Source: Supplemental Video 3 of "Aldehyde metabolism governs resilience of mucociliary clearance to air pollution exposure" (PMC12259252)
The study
The authors expose mice to air-pollution particles or to naphthalene and test what the aldehyde-detoxifying enzyme ALDH1A1 does in the airway lining, including its cilia and mucociliary clearance.

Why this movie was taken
It is part of the ex vivo mucociliary transport assay. Mice received intranasal PBS or 100 µg diesel exhaust particles (DEP) every other day, six times; tracheas were isolated 3 days after the last dose, opened, and covered with 0.5 µm fluorescent beads (red dots). The tissue itself is not labelled. Four panels, left to right: PBS Aldh1a1+/- (control), PBS Aldh1a1-/- (knockout), DEP Aldh1a1+/-, DEP Aldh1a1-/-. Confocal, 20x; the methods give 136 ms between frames and a field of about 258 x 64 µm. The printed clock (00:00:00:00 to 00:00:01:17) looks like a playback timecode, so real duration is unsure. Printed scale bar 10 µm. Tracheal orientation is not stated.

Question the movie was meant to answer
How do beads move over the tracheal surface in each genotype, with and without DEP exposure: how uniform is their direction, and how straight are their paths?

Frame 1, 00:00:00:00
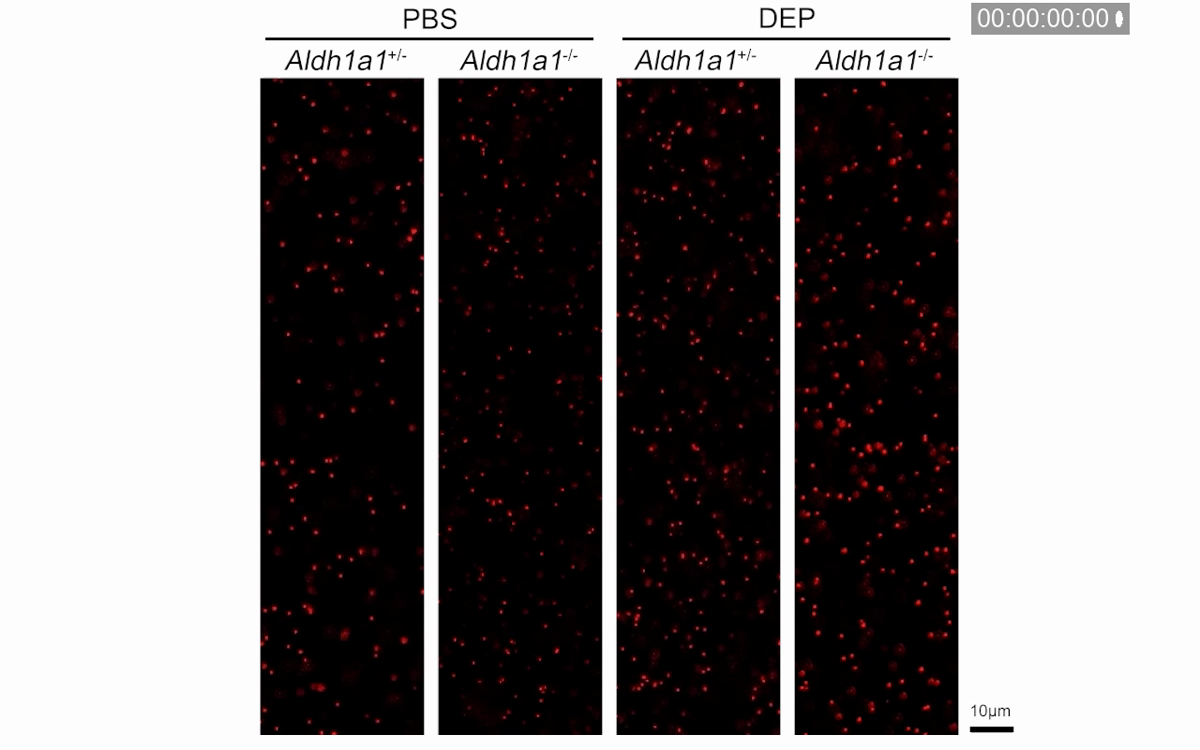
The tissue under these beads is the mouse tracheal lining, a sheet in which multiciliated cells sit among secretory cells, with basal cells beneath. Each multiciliated cell carries hundreds of motile cilia whose dynein motors, fuelled by ATP, bend them in a fast power stroke and a slower recovery stroke. In healthy trachea, planar polarity aligns these strokes within and between cells, so the surface fluid normally flows toward the larynx and carries trapped particles out. ALDH1A1 oxidises reactive aldehydes to carboxylic acids; without it, aldehydes from pollutants or lipid peroxidation could damage ciliary proteins or the cells that build cilia. The experiment asks whether losing the enzyme disturbs this flow, alone or after repeated DEP. The heterozygous control keeps one working allele.

The cells are unlabelled, so the beads, as passive tracers, report only the fluid the cilia drive. In all four tracheas they are scattered mostly as single points, without large mucus-like rafts, and some are blurred, so they probably lie at different depths. Both DEP tracheas carry more detectable beads than the PBS ones, and those over the DEP knockout are brightest; loading or focus could explain this, and neither shows failed clearance. One still frame cannot reveal beating, flow direction or path straightness; those need bead displacements.

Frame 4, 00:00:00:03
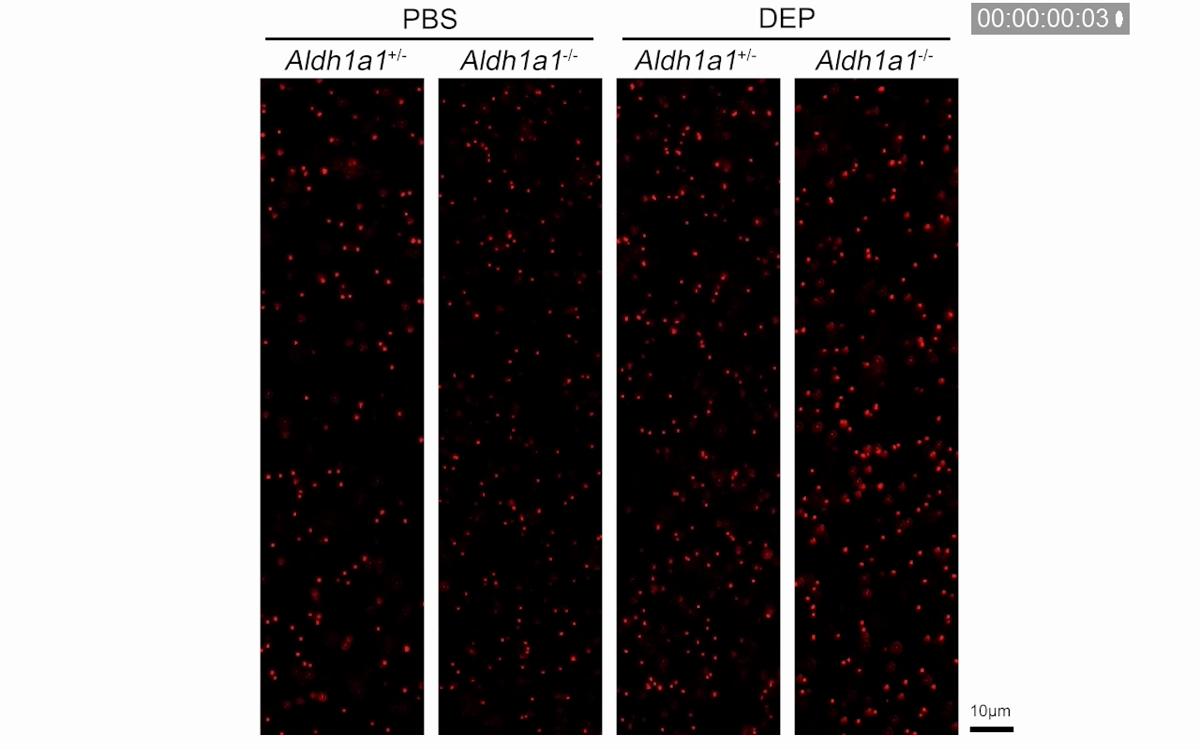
The cilia are driving surface fluid in both PBS tracheas and in the DEP heterozygote: no tracked bead in them moves against its neighbours. Control beads advance about 2.5 µm by the printed bar, roughly 30° off the strip's long axis, at similar speed everywhere. PBS knockout beads cover a similar median distance but on a course nearly crosswise, and those toward one end move about twice as far as those toward the other, so thrust there is graded along the tissue. In the DEP heterozygote, beads move about 2.3 µm obliquely and evenly along the strip. Such shared movement needs many multiciliated cells with similarly oriented strokes, so neither ALDH1A1 loss nor DEP alone has abolished flow here. Angle differences between tracheas mean little without known orientation.

Over the DEP knockout, beads shift only about 0.8 µm, much of it random jitter. Yet almost nine in ten have moved the same way along the strip, adding up to a mean drift near 0.6 µm. The surface fluid therefore still seems to flow, slowly. Fewer cilia, slower beating or misaligned strokes could each cause this.

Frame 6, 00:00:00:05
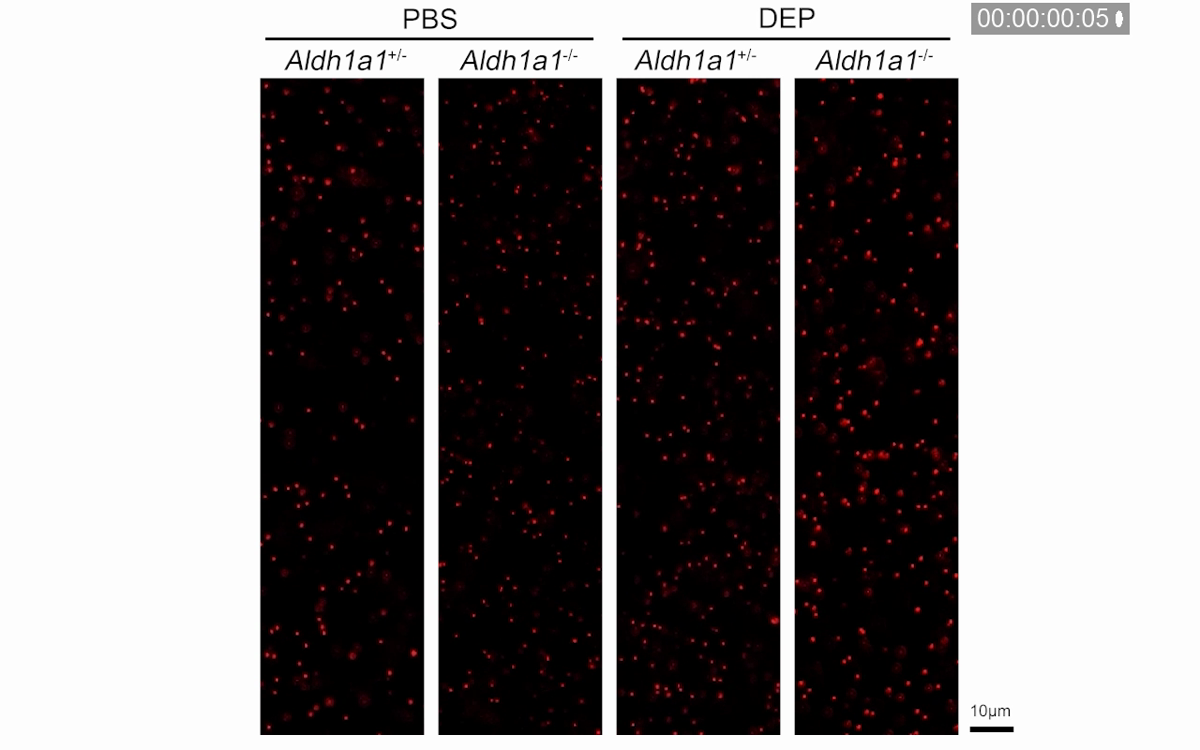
The PBS control cilia are still delivering steady net thrust: beads across that strip advance about 2.6 µm by the printed bar on the same slanted course, so the flow direction persists. The PBS knockout also keeps transporting on its nearly crosswise course. Its beads again travel about 1.8 µm toward one end and 3.2 µm toward the other, so bead groups spanning this gradient slowly shear apart. Because the fast end is the same as before, ciliary drive or the height of the imaged plane above the tissue probably differs along the strip.

In the DEP heterozygote, the lining moves fluid obliquely by about 2.4 µm, almost equally in every part of the strip, which argues for evenly distributed propulsion. In the DEP knockout, beads shift about 0.8 µm, and the dense mid-field row stays nearly in place. Four in five still shift the same way along the strip, with a mean drift near 0.5 µm, so the weak flow seen before continues. Random jitter is as large as this drift over so short an interval, so path straightness cannot yet be judged there.

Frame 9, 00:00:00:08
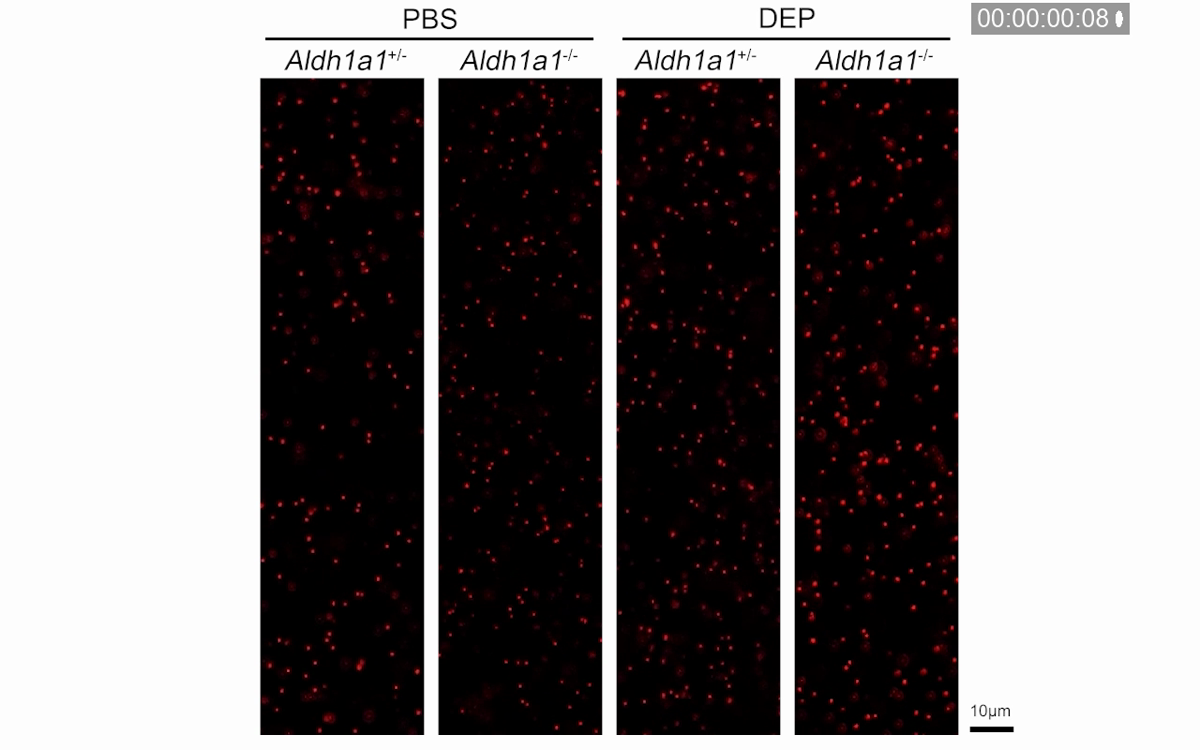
The control cilia keep producing a sustained, directional flow: beads advance about 3.6 µm by the printed bar on the same slant. Beads followed from the start have nearly straight paths, with net travel about 95% of path length, as well-oriented strokes would give.

The PBS knockout and the DEP heterozygote do almost as well. PBS knockout beads move about 3.3 µm nearly crosswise, and DEP heterozygote beads about 3.1 µm obliquely, both with paths so far as straight as control. In the heterozygote even the slow beads travel about 2 µm, so no stretch of its lining has stopped pushing. In the PBS knockout the same end of the strip remains faster.

Over the DEP knockout, beads creep together along the strip by about 0.9 µm on average. Those followed from the start have gained about 2 µm net, nearly all in one direction, while control beads gained over 8 µm. Their paths are only about half as straight, because jitter of similar size to the other tracheas now rivals the drift. Beads that jitter this freely are probably not trapped in mucus, which points to weak ciliary propulsion, although slow sample drift could add to it.

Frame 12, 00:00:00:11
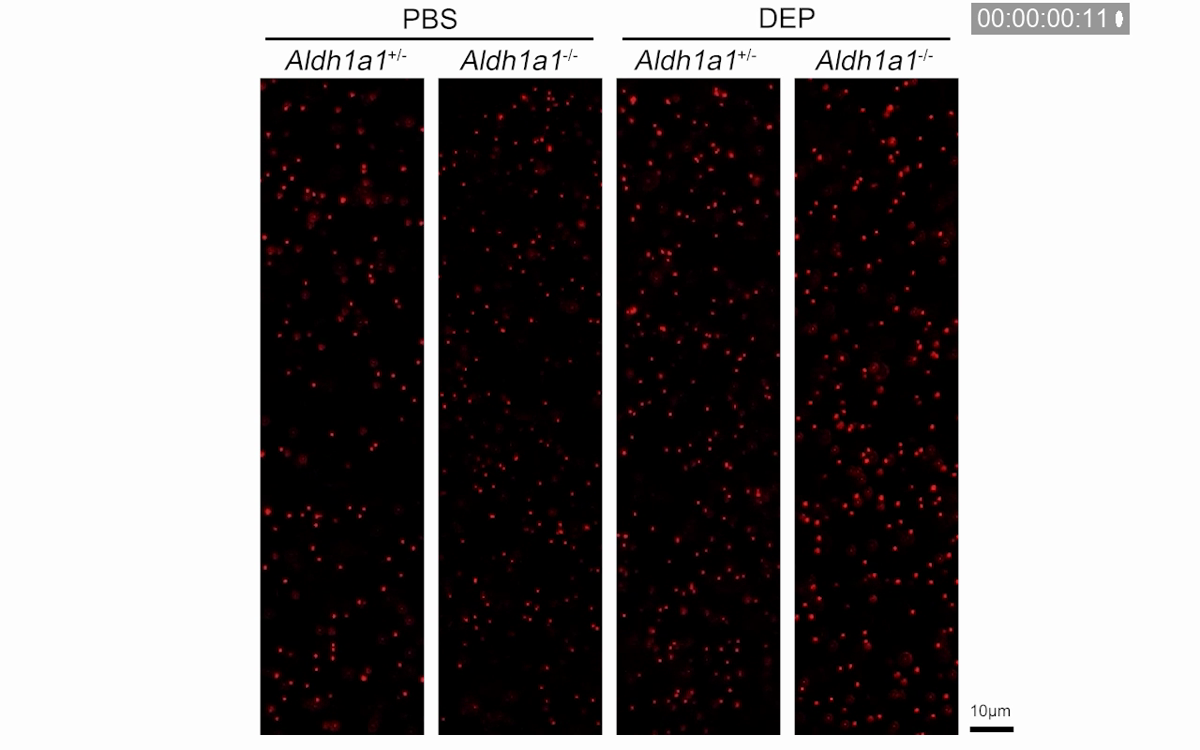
The control cilia sustain their directed flow: beads throughout the strip move together on the same slanted course, roughly 2.5 µm by the printed bar (about 4 µm if the stated field size is right). Small changes within close pairs are probably Brownian motion and do not alter the overall heading.

The PBS knockout epithelium moves fluid just as far at the median, about 2.4 µm, but beads near its fast end cover twice the distance of those near its slow end. Across the panel, a bead's place along the strip predicts its speed and its blur does not, so regional drive explains the spread better than bead depth.

In the DEP heterozygote, beads in every part of the strip share an oblique heading and travel about 1.5 to 3 µm, so stroke direction looks broadly aligned.

The DEP knockout remains weakest, with most beads shifting 1 µm or less. Four in five still go the same way. Since the start they have gained about 2.5 µm net, against 11 µm in control, and pure diffusion would not favour one direction. A slow residual flow is therefore well supported, though its source is not seen.

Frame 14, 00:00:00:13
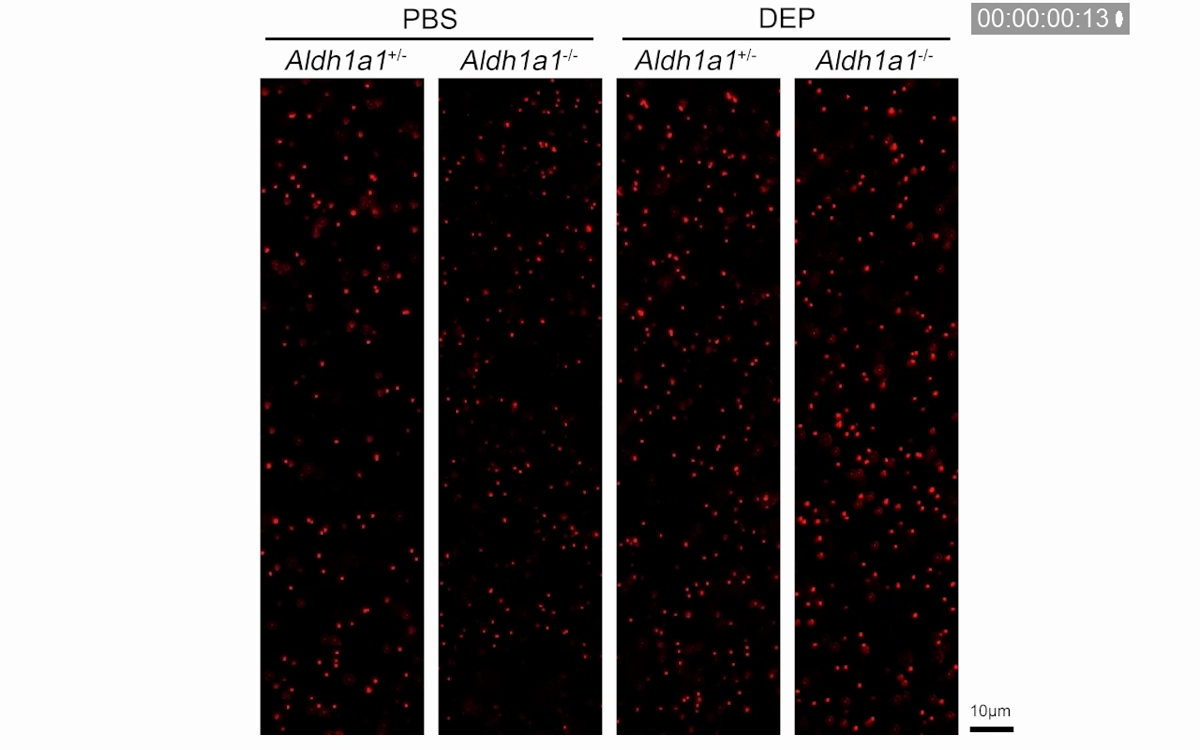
The control cilia maintain directed transport. Separate bead groups again travel about 2 to 3 µm by the printed bar on the familiar slanted course. That persistence supports well-aligned strokes and straight paths so far.

The PBS knockout lining is equally coherent: beads in all regions move the same nearly crosswise way, by about 2.4 µm at the median and less toward its slow end, as in every interval so far. Losing ALDH1A1 alone has therefore left both stroke alignment and average thrust close to control in this field.

In the DEP heterozygote, cilia push beads about 2.4 µm obliquely, with almost the same heading and distance in all parts of the strip. One working allele still supports even propulsion after repeated DEP.

The DEP knockout still shows the least transport, with a median shift of about 0.8 µm. Its beads nevertheless share a heading along the strip, with more than four in five moving that way and a mean drift near 0.6 µm. Such a repeated heading fits cilia that are still partly aligned but push weakly, for example because they are few or slow.

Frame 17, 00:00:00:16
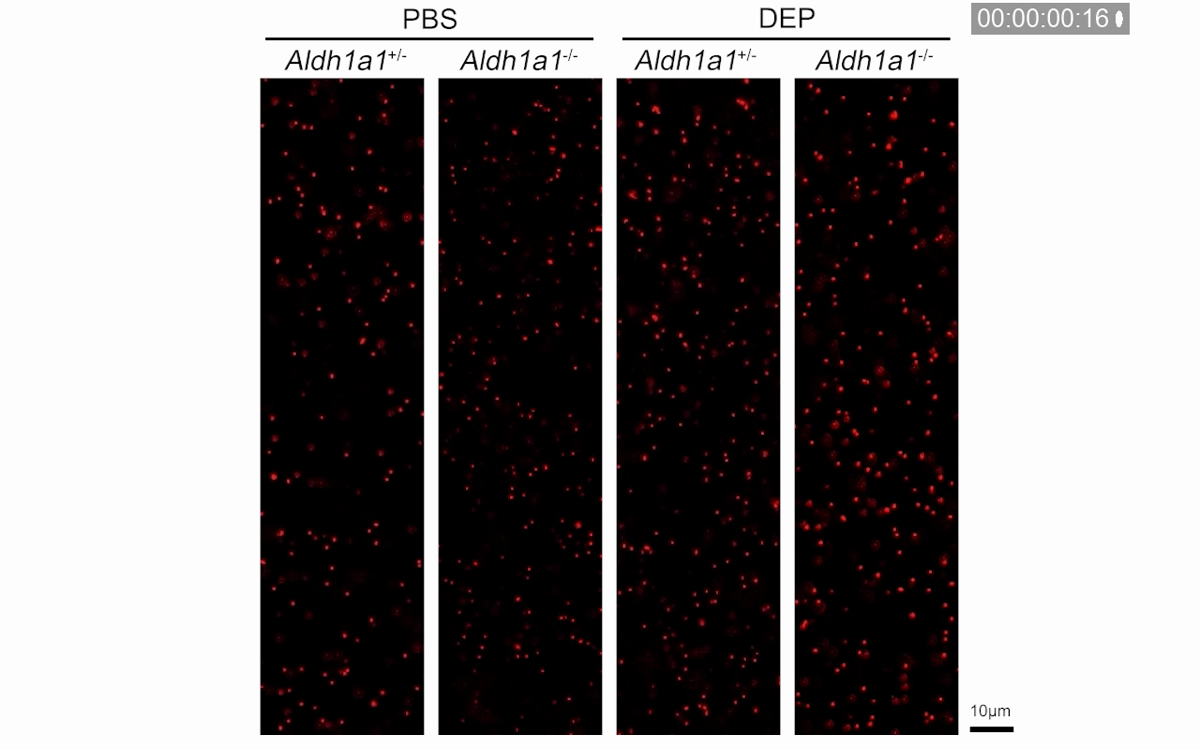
The control cilia continue to push fluid steadily on the same slanted course. Beads advance about 3.3 µm by the printed bar, some more than 4 µm, with no reversal of heading, which further supports straight paths and aligned strokes. The PBS knockout keeps pace at about 3.1 µm on one nearly crosswise heading. It differs from control in speed along the strip, about 2.4 µm toward one end and 4 µm toward the other, and hardly in direction.

The DEP heterozygote lining carries beads about 3 µm, obliquely and evenly. In all these tracheas most travel comes late in the interval, and the DEP knockout's small drift is also largest then. Separate tissues cannot synchronise their cilia, so this surge is uneven playback timing and not a burst of beating. Comparisons between panels within an interval still hold.

The DEP knockout again moves least, its beads shifting about 1 µm. Their mean drift of 0.7 µm keeps the same heading along the strip as before, roughly a fifth of control travel. Net transport is weak but continuing; beating itself remains unseen.

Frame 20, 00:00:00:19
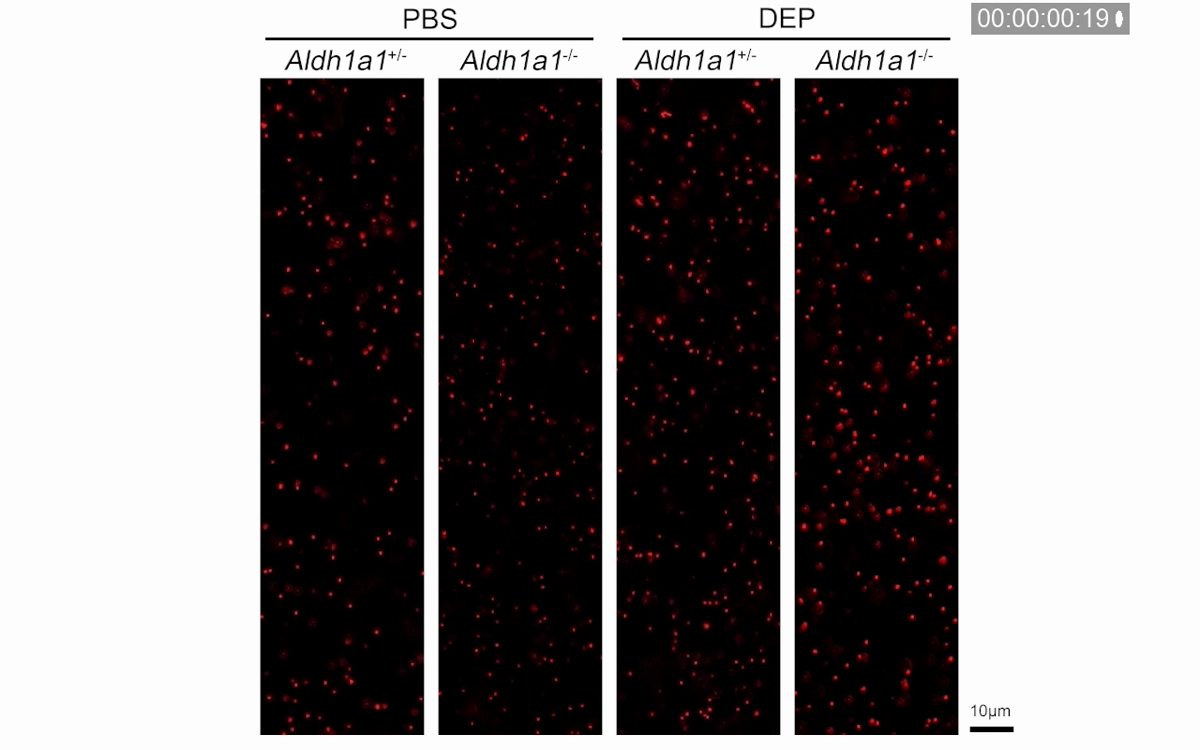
The control cilia keep up their directed thrust: bead groups in separate parts of the strip again advance about 2.5 µm by the printed bar on the same slanted course. So many repeats of one heading are what aligned strokes and straight paths would produce.

The PBS knockout lining pumps as strongly, carrying beads about 2.6 µm nearly crosswise, again faster toward one end. The DEP heterozygote moves beads about 2 µm, slightly less than before, and its heading tilts a little further along the strip. Repeated DEP with one working allele has therefore not stopped transport in this field, though the flow is not perfectly steady.

The DEP knockout still transports least, with beads shifting about 0.9 µm. Almost nine in ten move the same way along the strip, and every bead followed since the start has gained ground in that direction, about 5 µm against 19 µm in control. Diffusion cannot do this, so a slow flow persists. Beads toward one end creep somewhat faster than those at the other, which a rigid drift of the whole sample would not produce. Weak ciliary drive is the likeliest source.

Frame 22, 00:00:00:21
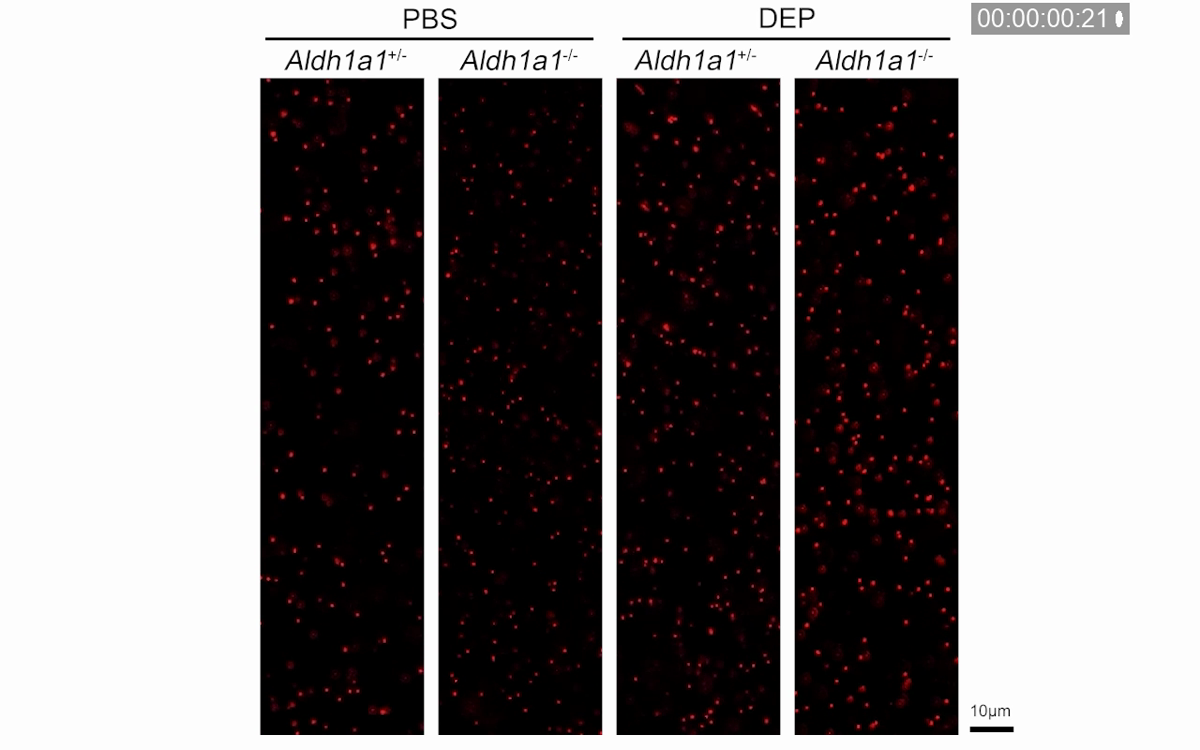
The control cilia keep propelling surface fluid with a stable heading: beads throughout the strip advance about 2 to 3 µm by the printed bar on the usual slant, as expected of steady beating averaged over many strokes. The PBS knockout lining pumps as strongly, moving beads about 2.6 µm nearly crosswise, from 1.7 µm toward its slow end to over 3 µm toward its fast end.

In the DEP heterozygote, beads throughout the strip shift about 2 µm at nearly the same oblique angle. Their heading has now turned roughly 10° further along the strip than at the start, mainly because crosswise travel has shrunk. The change is shared by the whole field, so it probably reflects the local flow and not one faulty patch.

The DEP knockout again transports least, with a median shift of about 0.8 µm, but more than nine in ten beads move the same way along the strip. This shared drift of about 0.6 µm, a quarter of control, fits weak residual ciliary drive. Slow, sparse or partly misaligned beating would look alike, since the beads report only the fluid.

